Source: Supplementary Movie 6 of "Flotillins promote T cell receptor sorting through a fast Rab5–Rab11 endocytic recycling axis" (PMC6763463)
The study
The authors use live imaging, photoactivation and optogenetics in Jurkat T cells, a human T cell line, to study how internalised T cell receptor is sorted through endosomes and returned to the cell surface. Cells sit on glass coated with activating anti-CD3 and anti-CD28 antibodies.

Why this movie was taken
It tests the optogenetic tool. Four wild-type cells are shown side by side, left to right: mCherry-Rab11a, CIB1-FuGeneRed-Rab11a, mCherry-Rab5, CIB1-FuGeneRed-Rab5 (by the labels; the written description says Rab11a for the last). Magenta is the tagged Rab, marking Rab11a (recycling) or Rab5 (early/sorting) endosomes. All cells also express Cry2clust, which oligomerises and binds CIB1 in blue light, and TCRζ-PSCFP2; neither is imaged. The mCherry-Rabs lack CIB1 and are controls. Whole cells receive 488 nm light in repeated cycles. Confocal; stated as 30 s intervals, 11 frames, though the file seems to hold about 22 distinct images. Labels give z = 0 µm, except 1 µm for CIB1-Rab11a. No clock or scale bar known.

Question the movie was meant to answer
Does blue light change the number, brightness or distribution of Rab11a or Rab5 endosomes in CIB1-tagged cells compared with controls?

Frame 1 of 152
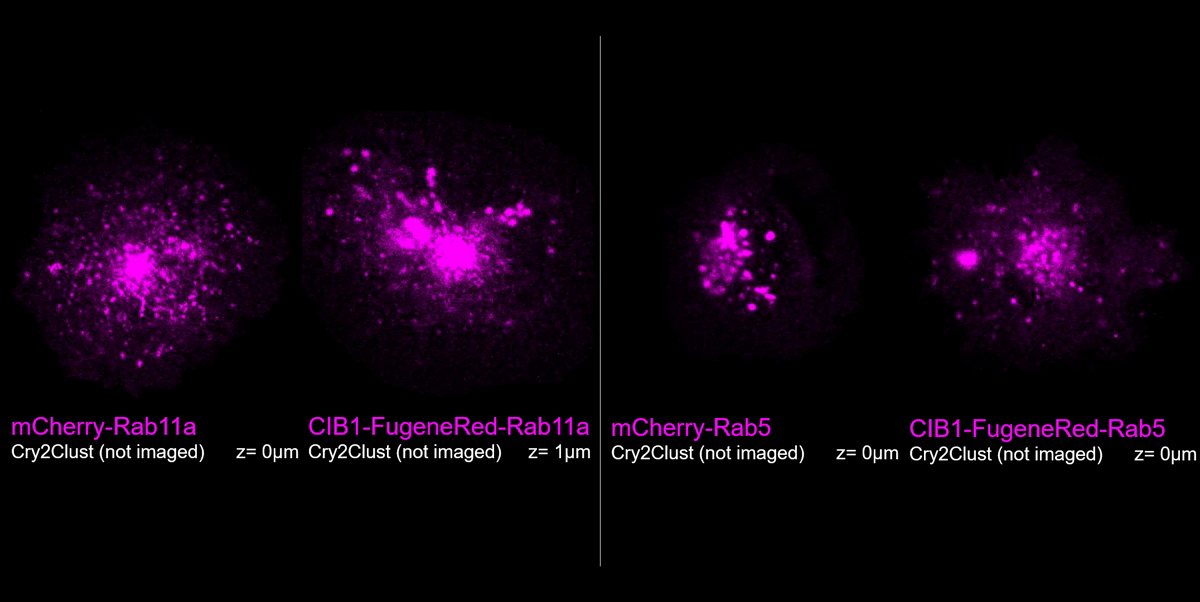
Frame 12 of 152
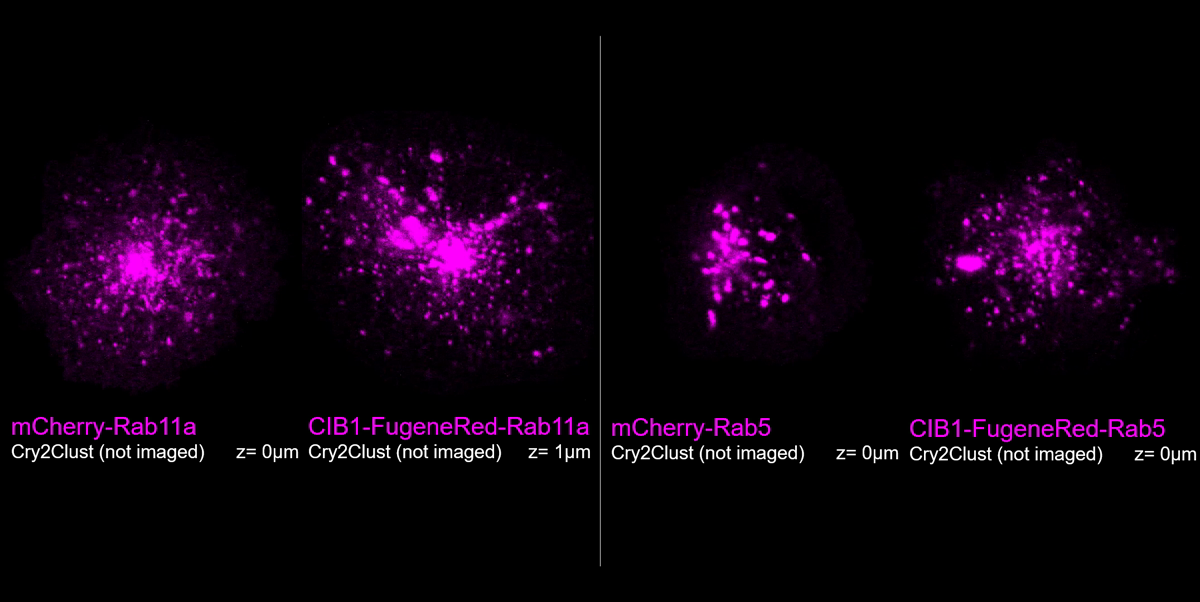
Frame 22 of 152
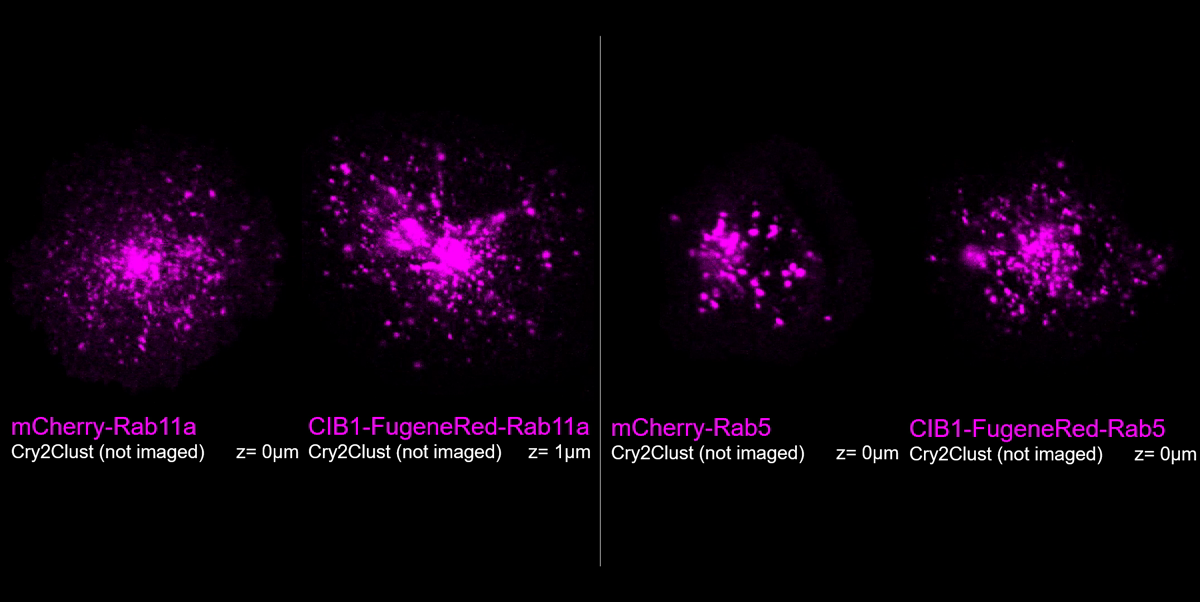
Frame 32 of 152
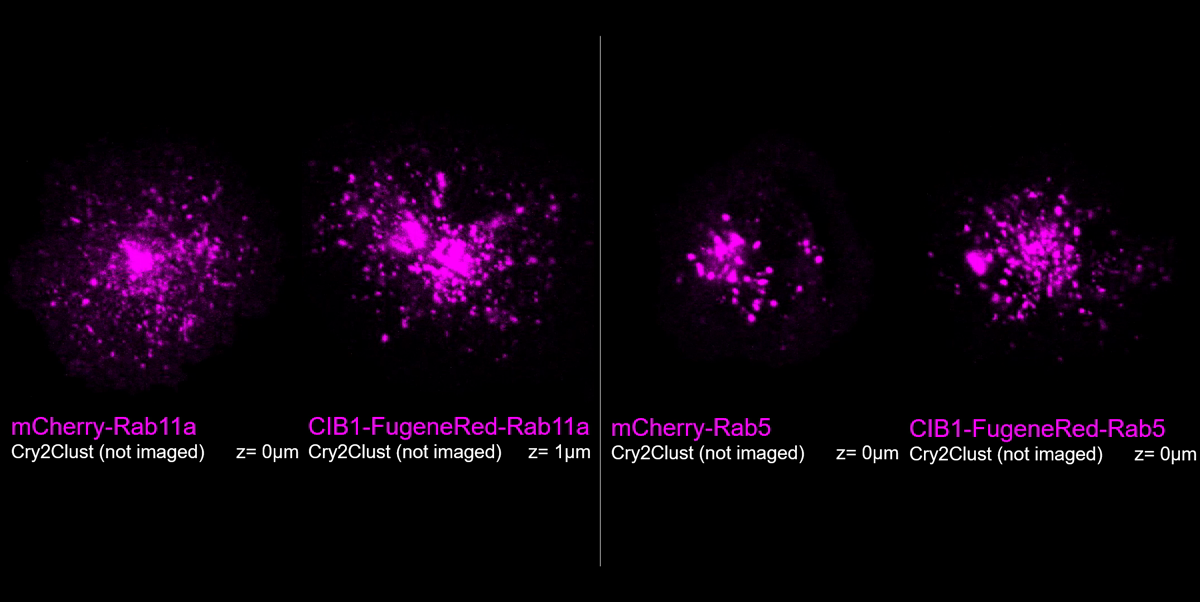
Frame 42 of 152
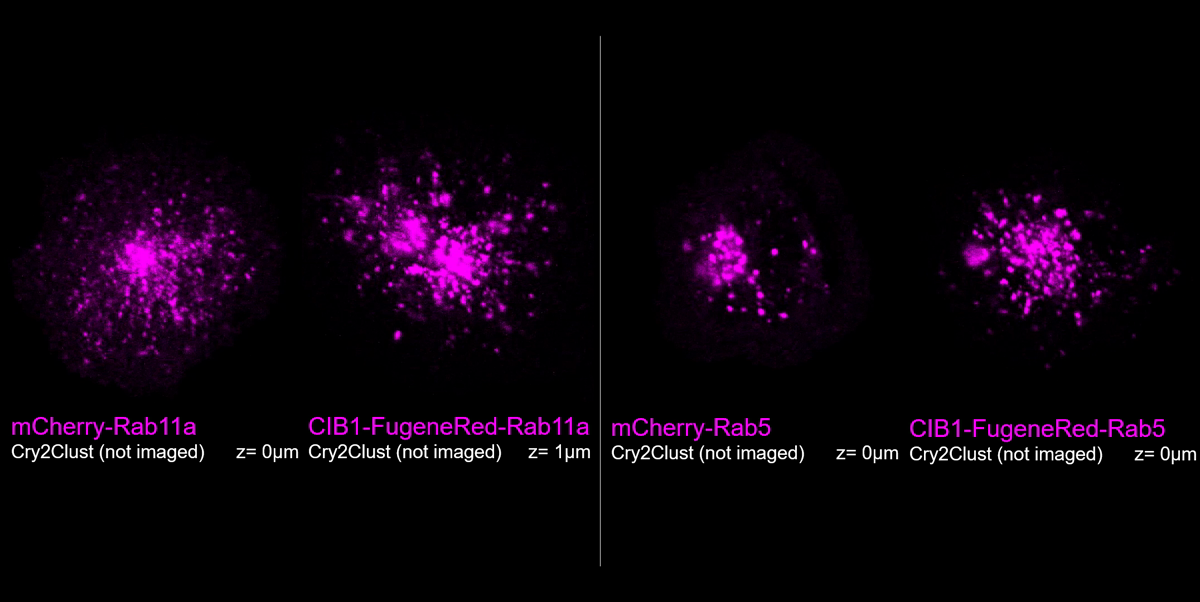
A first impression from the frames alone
Light may pull the dispersed, possibly cytosolic, Rab pool into puncta as well as crosslinking vesicles. Seen: both CIB1 cells lose much of their haze and gain resolvable puncta in their first image change (visible by frame 11 for Rab5 and frame 12 for Rab11a) while total signal is nearly unchanged. The haze keeps falling, by more than 80% by frame 42 in the earlier measurements, while the controls keep most of theirs. Known: cytosolic Rab is normally a GDI-bound reserve for membrane delivery, and Cry2clust can form oligomers within seconds. Inference: the tool may sequester this reserve, so a trafficking defect could come from Rab depletion as well as from vesicle tethering. Unresolved small vesicles being crosslinked would look the same, and bleaching may contribute after the first step.

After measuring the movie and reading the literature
Blue light drains diffuse Rab into spots
In two of two tagged cells, and neither of two controls, one step of blue light removed a quarter to two-fifths of the diffuse Rab signal while separate spots brightened; whether that signal was freely moving Rab or vesicles too small to see is untested.

Rab proteins cycle between membranes and a soluble reserve. The tool tested here is meant to tie Rab-bearing endosomes together in blue light. The first reader proposed that it also captures the diffuse Rab pool. The decisive tests (membrane-dead CIB1-Rab, no blue light, no Cry2, FRAP or a membrane marker) are absent from these files, so the source of the haze cannot be named.

The observation holds for 2 of 2 CIB1 cells and 0 of 2 controls, one cell per construct. In the first new image (frame 12 for Rab11a, frame 8 for Rab5), signal between spots falls by 25% and 42%; controls change by 1%. Isolated spots brighten from 50 to 79 and from 55 to 81 grey levels at unchanged width; control spots do not. Blur strong enough to restore the haze removes every spot, so defocus fails. By frame 42 the loss is 81% for Rab5 and 66-80% for Rab11a, against 6% and 23% in controls.

Several results limit this. In CIB1-Rab5 the gain lies in the core (+112k against a 101k haze loss) while peripheral spot pixels fall; in CIB1-Rab11a only about half the loss reappears in spots. A control total rose 16.5% in one step, so flat totals are weak evidence. CIB1 totals later drop 25%, the outermost rim of one control also fades, and mCherry-Rab5 haze fades through Movie 7. The first step is therefore the sound part.

Replication is thin. Neither other movie opened tests the time course. Fig. 5b shows one more CIB1-Rab11a cell losing haze before 0 s. Fig. S4a shows about 70% more CIB1-Rab11a vesicles at 30 s, then fewer. The paper thus plots the spot half and pictures the haze half; I found no haze measurement or comment in the passages read.

As to cause, the rim empties within one interval away from visible spots, from which I infer a diffusible source as slightly likelier than tiny vesicles. Haze texture did not decide, and Movie 7's cyan overlap is ambiguous. Whether Rab depletion lowers TCR recycling is untested.

The nearest paper opened shows a CRY2/CIB trap emptying cytoplasmic Mps1-GFP into puncta. CIB1-Rab papers describe membrane clustering. The founding 2016 Rab study was not read. What remains is a new case of a known kind: a measured haze loss in two cells and a caution for interpreting the tool.

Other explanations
1. Crosslinking of unresolved small vesicles. For: would give the same pixels and fits Fig. S4a. Against: depletion reaches the thin rim away from visible spots within one interval, an indirect argument. Not excluded; about 35-40% as the main source.

2. Membrane-free Cry2/CIB1-Rab condensates. For: Cry2clust clusters alone. Against: nothing decisive. In Movie 7, 66% of CIB1-Rab5 spots carry cyan signal against 14% at shifted positions (1 cell), but this may be cargo, mCerulean-Cry2clust bleed-through or early photoconversion. About 20%, overlapping with the best explanation.

3. Focus change. Spot width is constant; blurring enough to restore the haze (6-10 px) leaves no spots, while the first images have 140 and 88. Under 5% for step 1; later z movement is possible.

4. Bleaching or fluorophore difference. Cannot brighten spots in step 1; does contribute later (totals -25%; control haze also fades in Movie 7). No dark control exists.

5. Cell retraction. Outlines remain visible after step 1, so it is not the first-step cause; may add to late Rab5 loss.

6. Display floor and compression. Inflate percentages; cannot by themselves produce the difference from controls with similar haze levels.

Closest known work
Nearest opened: PMC6406598 (opened, passages): LARIAT in S2 cells; light lowers cytoplasmic Mps1-GFP as it gathers in puncta and inactivates it. Same: a CRY2/CIB trap empties a diffuse pool into spots. Differs: not a Rab, no endosomes, different modules. What is left as new is only that the same behaviour is measured for CIB1-Rab5 and CIB1-Rab11a in one Jurkat cell each, with its caveat for recycling experiments.

PMC6763463 (opened): source; spot number and intensity plotted, haze loss pictured only.

PMC7062744 and PMC10212091 (opened, passages): CIB1-Rab11 (also Rab8 and Rab35) clustering read as membrane clustering or a traffic jam; no soluble-pool discussion found in those passages.

PMC5482817 (opened, passages): Cry2clust made for rapid homo-oligomerisation; no Rab result in those passages.

PMC11743975 (opened, passages): Cry2clust moves from cytosol to CIBN-tagged mitochondria and aggregates them.

PMC6548291 (abstract only): GDI keeps Rab5 soluble.

Nguyen et al. 2016 (Nat Chem Biol), the founding Rab oligomerisation study, was not found in the searchable set and not read; it may already show this.

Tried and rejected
Defocus simulation: rejected defocus for step 1. Spot width: no focus shift. Hidden black floor: lowers the percentages, leaves the control difference. Haze texture as a cytosol/vesicle test: did not discriminate. Distance-from-spot analysis: near bins are biased by spot light. Movie 7 cyan overlap as a cargo test: ambiguous, one cell. Movie 7 ring measurement: background contaminated by borders or labels; Rab11a contrast weak. Signal conservation as proof of transfer: downgraded, since a control total moved 16.5% in one step.

